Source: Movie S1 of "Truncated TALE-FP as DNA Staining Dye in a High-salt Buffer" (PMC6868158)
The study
The authors fuse a fluorescent protein to a shortened TALE DNA-binding protein (tTALE-FP, designed for the 7-base target TGTCTGT) and test it as a stain for single large DNA molecules in buffers of different salt concentration, as an alternative to intercalating dyes such as YOYO-1.

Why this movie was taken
It belongs to the flow-cell experiments. There are no cells; the sample is purified phage lambda DNA (48.5 kb, full contour length about 16.3 µm), each molecule tethered by one end to a PEG-coated coverslip through biotin and NeutrAvidin. The DNA was stained with about 2 nM tTALE-FP, and 1× TE buffer with 70 mM NaCl was then introduced under flow. Single-channel widefield fluorescence, shown in grey; the signal reports tTALE-FP on DNA. The text does not say whether this movie used the eGFP or mCherry version. Exposure 100 ms; the related kymogram covers about 20 s. No clock or scale bar is visible in the frames supplied.

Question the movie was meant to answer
What happens, if anything, to the shape of the tethered DNA molecules and to the amount and distribution of stain along them in the salt buffer?

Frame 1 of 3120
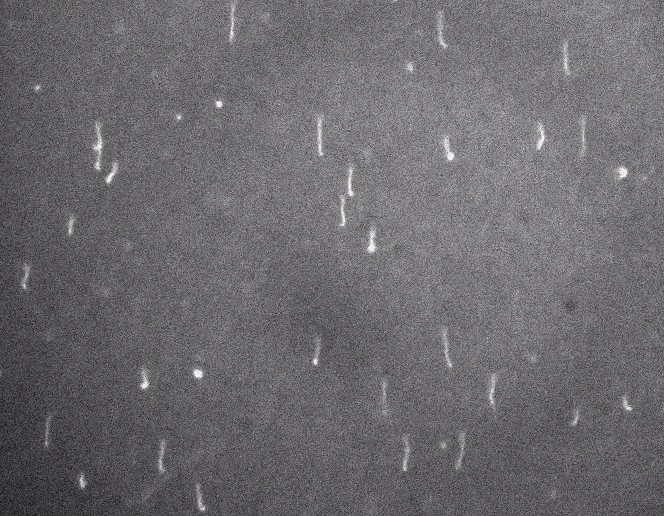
Each thread is a single lambda DNA molecule, held to the coverslip by one end and made visible by tTALE-FP proteins bound along it. In TALE proteins generally, the repeats follow the major groove and read bases, while positively charged residues also grip the phosphate backbone. An exact 7-base target should occur only about six times by chance in 48.5 kb, so the near-continuous staining here suggests that the protein also occupies mismatched or nonspecific sites. Flow drags on each molecule while thermal motion pulls it back toward a coil. Sodium ions screen the backbone charge, so the 70 mM NaCl buffer tests whether the stain holds, leaves or redistributes, and whether the DNA keeps its shape.

At this moment most molecules are extended and share nearly one direction, as expected under flow. Their unequal lengths probably reflect broken DNA, partial stretching or extra surface contacts. Several carry a dense spot at the lower end, which could be a slack, coiled free end, where tension is lowest, or protein and DNA gathered at the anchor; one frame cannot tell which. The isolated compact spots may be collapsed DNA, short fragments or protein aggregates. The diffuse background probably includes unbound tTALE-FP.

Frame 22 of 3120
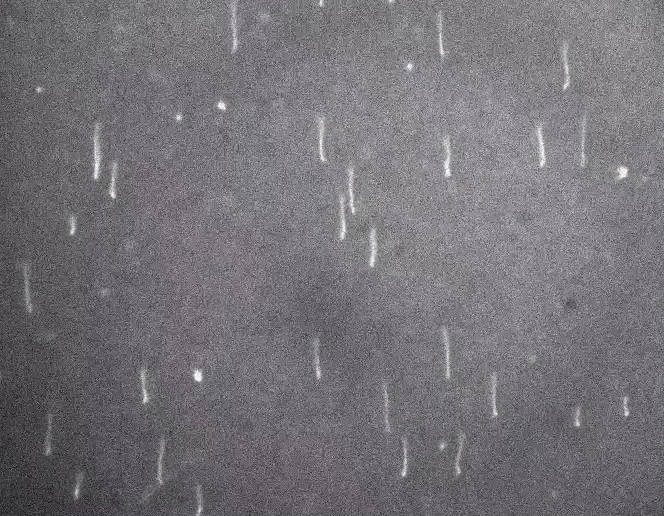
Flow is pulling slack out of the DNA. The upper ends of the molecules stay fixed while the lower ends advance downstream; a few threads become one and a half to two times longer, but the typical gain is about a fifth, leaving the median thread at roughly 60% of the extension an intact neighbour could reach. This settles an earlier uncertainty: the dense lower spots that unravelled were coiled free ends, not material at the anchor. The thread with a mid-length knot also straightens, and tilted molecules align.

Drag accumulates toward the tether, so tension is highest there and the free end uncoils last. The likeliest cause is rising flow or continued stretching under steady flow. Salt might also be loosening protein-mediated contacts, but these frames cannot show that. Stain remains along the extended threads, and the light per molecule does not fall, so the fading end spots reflect the same tTALE-FP spread over more length rather than unbinding. Some short threads barely lengthen and the compact spots do not open; they could be molecules still coiled, fragments, DNA with extra surface attachment or protein aggregates.

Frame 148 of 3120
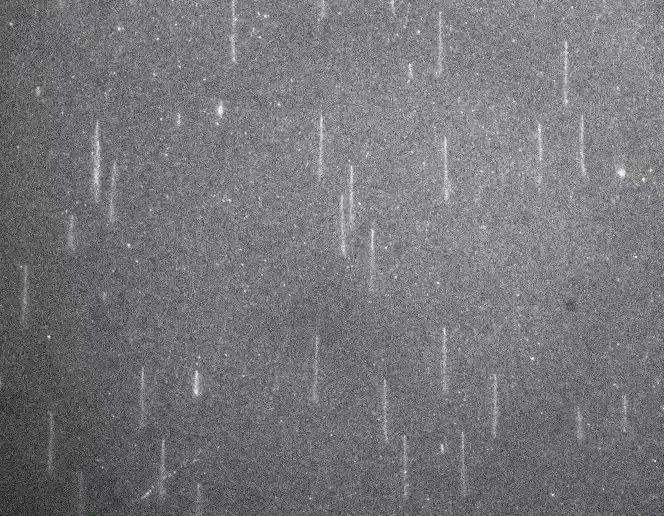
The DNA molecules uncoil almost fully under flow, fast at first and then ever more slowly. The median thread goes from about 60% of the extension it is approaching to about 96%, its remaining shortfall halving roughly every 40 frames, as expected when a chain nears the balance between drag and entropic recoil. Many threads converge on nearly the same length, as intact lambda molecules should. Their downstream ends look more diffuse, partly because thermal motion is greatest where tension is lowest and partly because focus softens again late in the interval.

Several compact spots now open into short threads and some short molecules lengthen clearly, so they were at least partly coiled DNA. The brightest spot near the right edge stays compact and may be an aggregate.

tTALE-FP still marks the molecules along their length. The threads dim, but in step with their stretching: the light per molecule stays about constant, so the same stain is spread over more length and no net loss to bleaching or salt needs to be invoked yet. The many new puncta appear as focus sharpens, so they are probably protein already on the coverslip rather than newly released stain. The beaded oblique line ignores the flow, perhaps DNA stuck at several points.

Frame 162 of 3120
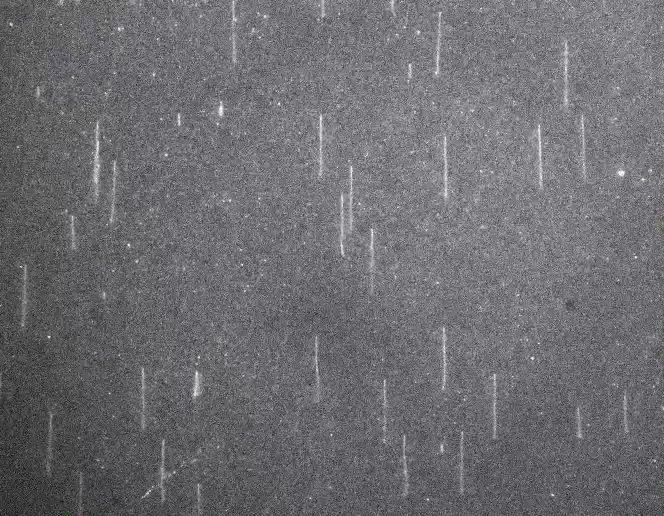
The DNA molecules are close to the balance between drag and entropic recoil: tethered ends stay put and most lengths barely change, with the median free end still about 4% short of the extension it is creeping toward. The few ends that reach slightly further or swing sideways move no more than thermal motion would produce where tension is lowest. No molecule recoils, clumps or detaches, but the interval spans only about two distinct camera exposures, so it tests little.

tTALE-FP remains along the full threads. Many molecules look narrower, crisper and a little brighter because focus recovers, so this is not evidence of new binding, and the unchanged signal over so short a time says nothing about how fast salt might remove the stain.

The short, bright molecule at lower left has a broad, bright free end. It is probably partly coiled, or more than one DNA molecule sharing an anchor, since intact single molecules nearby are longer, thinner and fainter.

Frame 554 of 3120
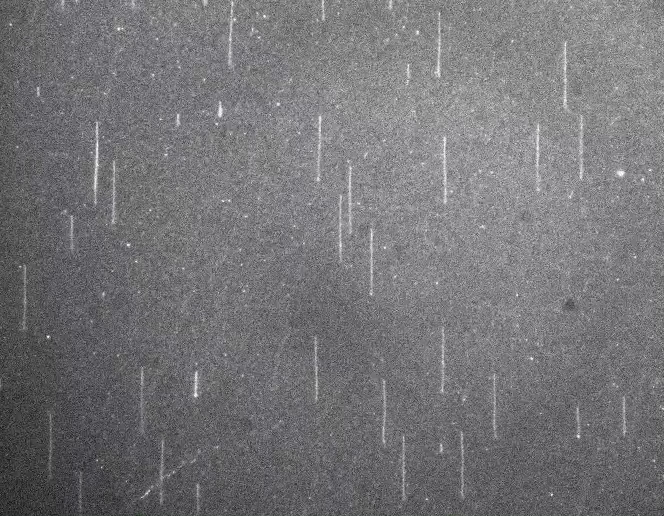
The DNA molecules complete their stretch, then hold a steady extension. Many of the long threads gain roughly 5% in length early in the interval while their tethered ends stay fixed, and bends and blurred free ends tighten into straighter lines. The gain continues the same slowing approach that began with the first uncoiling and has levelled off by about frame 300, so the last slack being pulled out under steady flow explains it; a small rise in flow is possible but not needed. DNA also stiffens as it nears full extension, which makes the last few percent slow.

The short, bright molecule at lower left narrows, lengthens slightly like its neighbours and keeps a bright tip, which may be residual coil, overlapping DNA or clustered protein.

tTALE-FP still marks whole threads, with no bare stretches spreading from either end. Diffuse background rises, most toward the upper right, and threads lose about a tenth of their contrast; free stain or illumination could cause this, so thread brightness alone cannot measure unbinding. No molecule visibly collapses or detaches in the salt buffer.

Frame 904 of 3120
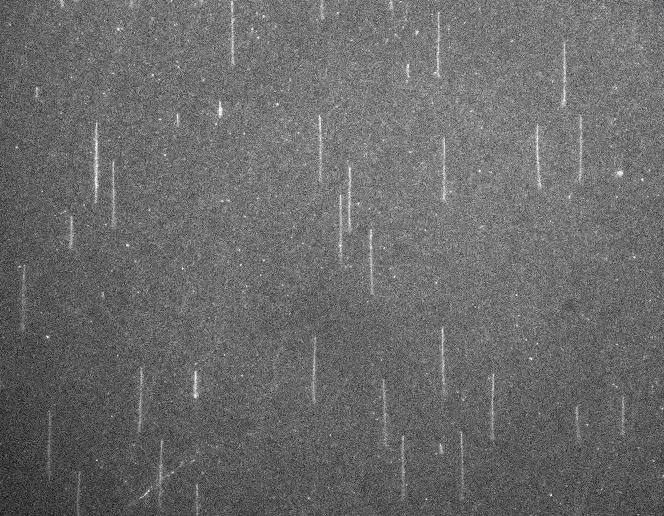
The tethered DNA molecules are at mechanical steady state: drag still balances entropic recoil, so the long threads keep constant lengths while their free ends sway and bend slightly, as thermal motion would produce.

The flow itself becomes visible when an untethered body, probably a loose DNA molecule, passes between the anchored threads at about frames 775 to 799. It travels more than two full thread-lengths toward the free ends in a few exposures, so flow is still running in the direction the tethers point. None of the anchored molecules is missing, so it came from elsewhere.

tTALE-FP still coats whole molecules, with no gaps opening, so the 70 mM NaCl buffer is not visibly stripping it. Diffuse background falls and evens out, so the earlier rise was not sustained release of stain. Some surface puncta and the far part of the oblique line fade, through photobleaching or protein loss. One short thread near the lower right loses its bright tip at about frame 730 and becomes about a tenth longer, perhaps as a last coil opens.

The brightest long thread at left exceeds its neighbours' common length and is brightest in its middle, where the signal equals the sum of its upstream and downstream parts. That is what two full-length molecules overlapping would give, with anchors offset by about a third of a length.

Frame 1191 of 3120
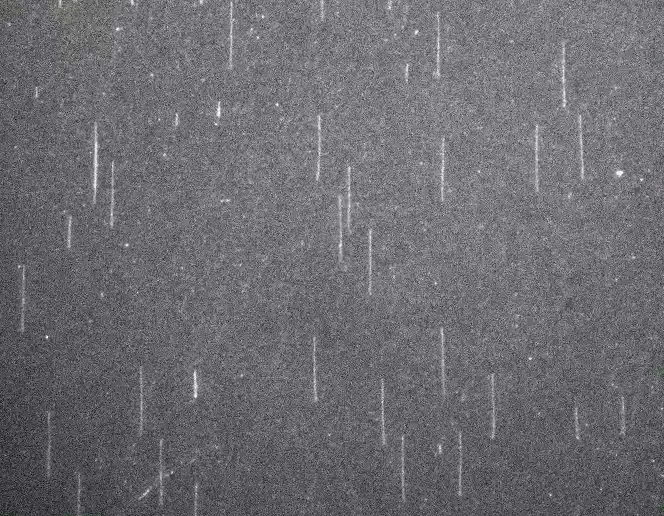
The tethered DNA molecules stay at the same balance of drag and entropic recoil. Their anchors do not move relative to one another, the long threads keep their common length, and bends come and go without a trend, as thermal swinging of free ends would produce. The 70 mM NaCl buffer still causes no lasting recoil, clumping or detachment.

The brightest long thread at left keeps its standing pattern of a bright middle with a thinner tail beyond it, and the tail sometimes swings out of line with the brighter part. This fits two full-length molecules lying side by side, the tail being the stretch where only the downstream one remains.

Many faint surface puncta fade while the DNA threads remain continuously marked by tTALE-FP; the puncta lose about a quarter of their contrast over the interval, the threads about a tenth. Stuck protein that bleaches or leaves is lost for good, whereas protein on DNA might be replaced from solution; each thread also carries many more fluorophores, so the same loss would look less patchy. These frames cannot separate the explanations.

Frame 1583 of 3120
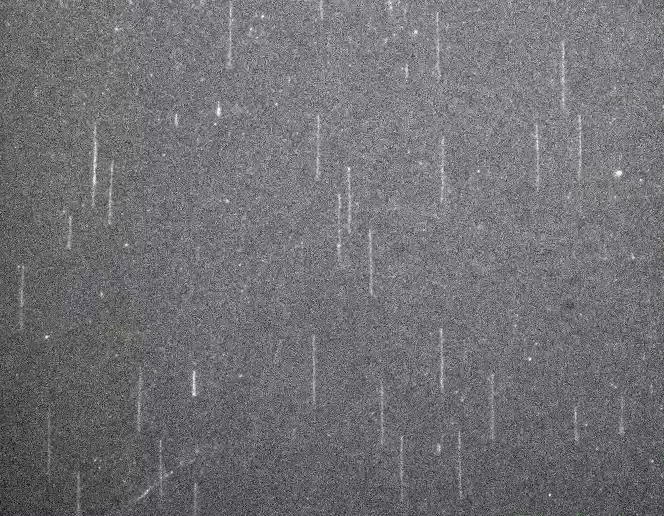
The tethered DNA molecules keep the same balance of drag and entropic recoil: anchors stay fixed, long threads hold their length, and free ends only sway. The 70 mM NaCl buffer therefore still causes no lasting change in shape.

The stain is what changes, and only slowly. The threads lose about a fifth of their signal while the images grow noisier, yet tTALE-FP can still be followed to the free ends. Loss spread along whole molecules fits photobleaching or scattered unbinding, rather than stripping that starts at an end. The large compact spot at right keeps a near-saturated peak, but its total light drops by about the same fraction as the threads, so it gives no sign that DNA is losing stain selectively. Contrast also appears to be rescaled from image to image, so absolute brightness is a poor guide.

One central thread shows a brighter dot at the same place in its downstream half throughout. This could be a tTALE-FP cluster on the DNA, or stuck protein beneath it. The beaded oblique line has faded but keeps its course, consistent with DNA pinned at several points.

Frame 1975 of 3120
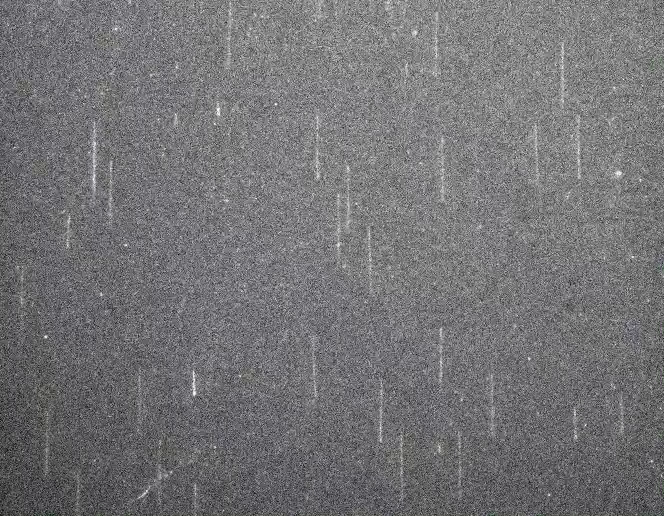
The tethered DNA molecules remain near the same balance of drag and entropic recoil: anchors hold, free ends sway, and most threads keep their length within a few percent. Two small changes stand out. The short, bright molecule at lower left draws its tip back by nearly a tenth of its length around the start of the interval and stays that way, without an abrupt drop in its light, so DNA or protein at the tip has probably folded in rather than broken off. One long thread in the lower middle also ends about 5% shorter, through a little recoil or loss of stain at its tip. No molecule collapses or detaches in the 70 mM NaCl buffer.

The tTALE-FP signal continues its slow loss of contrast. The leftmost thread is faint, and some others look shorter in single frames because their free ends sink into the noise. Background brightness and noise rise together across the whole field, as if the display were stretched to compensate for falling light, so the true loss is probably larger than it looks. It fits photobleaching or scattered unbinding, since no bare stretch spreads along a molecule.

The large spot at right loses total light about as fast as the threads. The bright left molecule fades in all three of its parts, its middle still strongest and its single-strand tail now faint, consistent with two overlapping molecules. The central thread's dot stays in place, so whatever protein forms it is not visibly sliding.

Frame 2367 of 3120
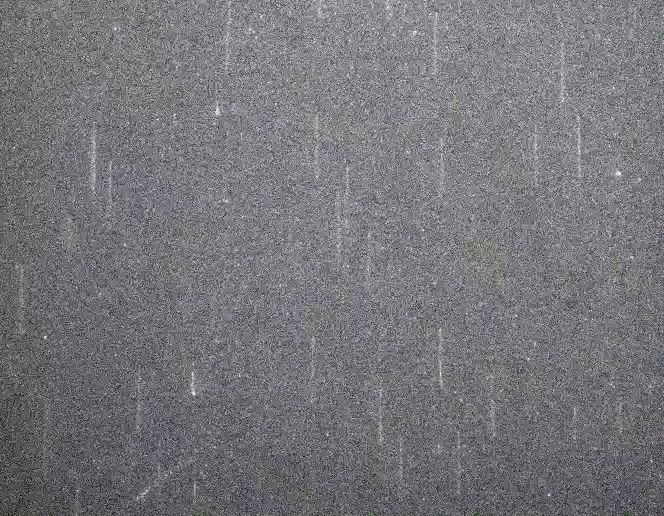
The tethered DNA molecules still sit where drag balances entropic recoil. Anchors hold, and threads that can be traced to their tips keep their length within a few percent, so the 70 mM NaCl buffer still causes no visible collapse.

The tTALE-FP signal keeps sinking toward the noise, losing roughly another quarter. Many threads now look broken in single frames, but the gaps shift from moment to moment, so they are more likely weak signal than bare DNA. The faint leftmost thread remains traceable over its full length, so its DNA is still there. The short, bright molecule at lower left dims along its whole length at a similar rate, with its tip still slightly the brightest part, so nothing is being shed from one end.

The large spot at right stays compact and loses light about as the threads do, while the small compact spot at left hardly fades. Compact spots therefore give mixed evidence on whether bleaching alone explains the loss. The central thread's dot fades along with its thread and is hard to see in single frames, but keeps its place, so the protein forming it has neither left abruptly nor moved.

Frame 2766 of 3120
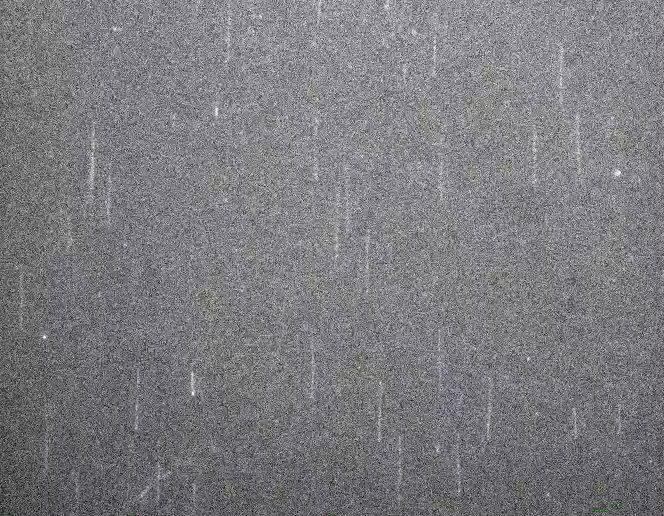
The tethered DNA molecules stay where drag balances entropic recoil. Anchors hold and the traceable threads keep their length, so the 70 mM NaCl buffer still causes no visible collapse or detachment. A short thread between the leftmost molecule and the bright left molecule alternates between a broad smear and a thin line, probably the thermal swinging of a slack free end.

tTALE-FP shows no clear further loss from the DNA here. Threads drop into the noise and return, and several lower ones end as traceable as before, which supports reading their moving gaps as weak signal rather than bare DNA. Slower bleaching as fluorophores run out, or replacement of lost protein by any tTALE-FP still in solution, could explain this near-plateau, but noise would hide a small loss. The bright left molecule's faint tail also reappears, so its DNA is still there.

Meanwhile, more surface puncta vanish and the oblique line is reduced mostly to its lower part, consistent with stuck protein bleaching or leaving without replacement.

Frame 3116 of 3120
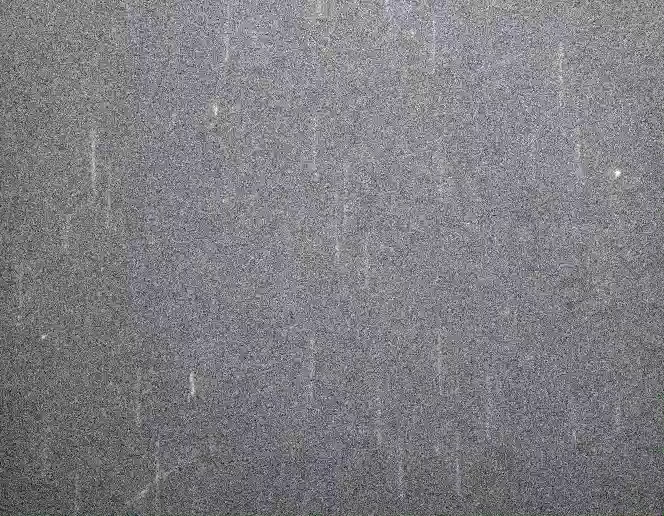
The tethered DNA molecules finish the movie still held between drag and entropic recoil. Anchors stay fixed and traceable threads keep their length within a few percent, so the 70 mM NaCl buffer has caused no visible collapse, clumping or release of tethered DNA.

The tTALE-FP threads sink further toward the noise, but mainly because focus drifts: they become about 40% wider while their total light hardly changes, so the near-plateau in stain essentially continues. Most threads are now barely above noise in single frames, including one long thread near the large right spot. Still no bare stretch spreads from an end. The short, bright molecule at lower left keeps its length and the light at its tip; the tip only looks less distinct because it is blurred.

The oblique line's upper part is traceable, so that DNA still carries stain. The small compact spot at left becomes dimmer at its peak but keeps its total light, so it is not bleaching visibly here and does not help to explain the earlier fading of the threads. Without a no-salt or reduced-light comparison, photobleaching and slow unbinding both remain open.

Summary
Each thread is a lambda DNA molecule anchored at one end, stretched by flow and pulled back by entropic recoil, with bound tTALE-FP making it visible. No reliable clock is available, so times are frame numbers; each distinct image repeats for about 7 or 8 file frames, so 100 ms exposures would make the movie about 40 s long.

At frame 1 the molecules are partly coiled, at about 55% of their final length, many with dense free ends. Slack pays out downstream, quickly at first and then ever more slowly, reaching about 60% by frame 22, 96% by frame 148 and a plateau by about frame 300. Some compact spots open into short threads. A loose body, probably untethered DNA, drifts downstream past the tethers at about frames 775 to 799, showing that flow is still running. From the plateau to frame 3116, anchors hold, free ends sway thermally and lengths stay within a few percent; one short bright molecule draws its tip back by nearly a tenth around frames 1550 to 1700.

tTALE-FP marks whole molecules. Dimming during uncoiling only reflects the same stain spread over more length. A slow loss follows, clear by frame 1583, and levels off after about frame 2400. At the end most threads are barely above noise, but the last drop is mostly defocus. No bare stretch spreads from either end. Many surface puncta fade, faster than the threads.

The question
The movie answers this partly. For shape, the evidence is good: the tethered DNA uncoils in one decelerating approach to full stretch, then stays extended without visible collapse, clumping or detachment through frame 3116. Flow is the likeliest cause of the stretching, so it cannot be credited to salt.

For stain, tTALE-FP remains along the full threads, so 70 mM NaCl does not rapidly strip or visibly redistribute it. The displayed signal per thread still falls to a little under half, and the contrast against noise to about a quarter. The image scaling appears to change with time, so the true loss is uncertain and probably exceeds the displayed one. A 21.5-repeat TALE on DNA in 80 mM KCl had bound times of about 0.7 and 4 s (PMC4458887). If tTALE-FP is similar, the lasting stain here would need repeated rebinding or a supply from solution. Photobleaching and slow unbinding cannot be separated without other salt concentrations and reduced-light controls: the large right spot fades about like the DNA, but a small left spot hardly fades. The moment salt arrived is not marked.

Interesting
1. Stain is near-continuous, although only about six exact targets are expected by chance in lambda. tTALE-FP probably also binds mismatched or nonspecific DNA, as longer TALEs do while sliding and hopping along DNA (PMC4458887). Most long threads (14 of 18) are about a tenth dimmer at 30 to 50% of their length from the anchor, a weak hint of sequence preference. I am fairly confident of the mismatch in numbers, less so of the binding mode. Mapping intensity against sequence, using a target-altered tTALE and imaging at higher salt would test it.

2. The short molecule at lower left stays brighter than longer neighbours, at under half their length, and its tip draws back slightly midway. It could be DNA folded back on itself, several fragments on one anchor, or DNA carrying clustered protein. My confidence in any one is low. Total intensity per molecule, and cutting with a single-site restriction enzyme under flow, could distinguish them. The over-long bright thread at left is clearer: its bright middle equals the sum of its two fainter ends, so two full-length molecules almost certainly overlap.

3. Several compact spots open under flow (by frame 148), but the large right spot never does. The first were at least partly coiled DNA, fairly surely; the second may be a protein aggregate or DNA condensed by protein. DNase, a second DNA dye and varied tTALE-FP concentration would test this.

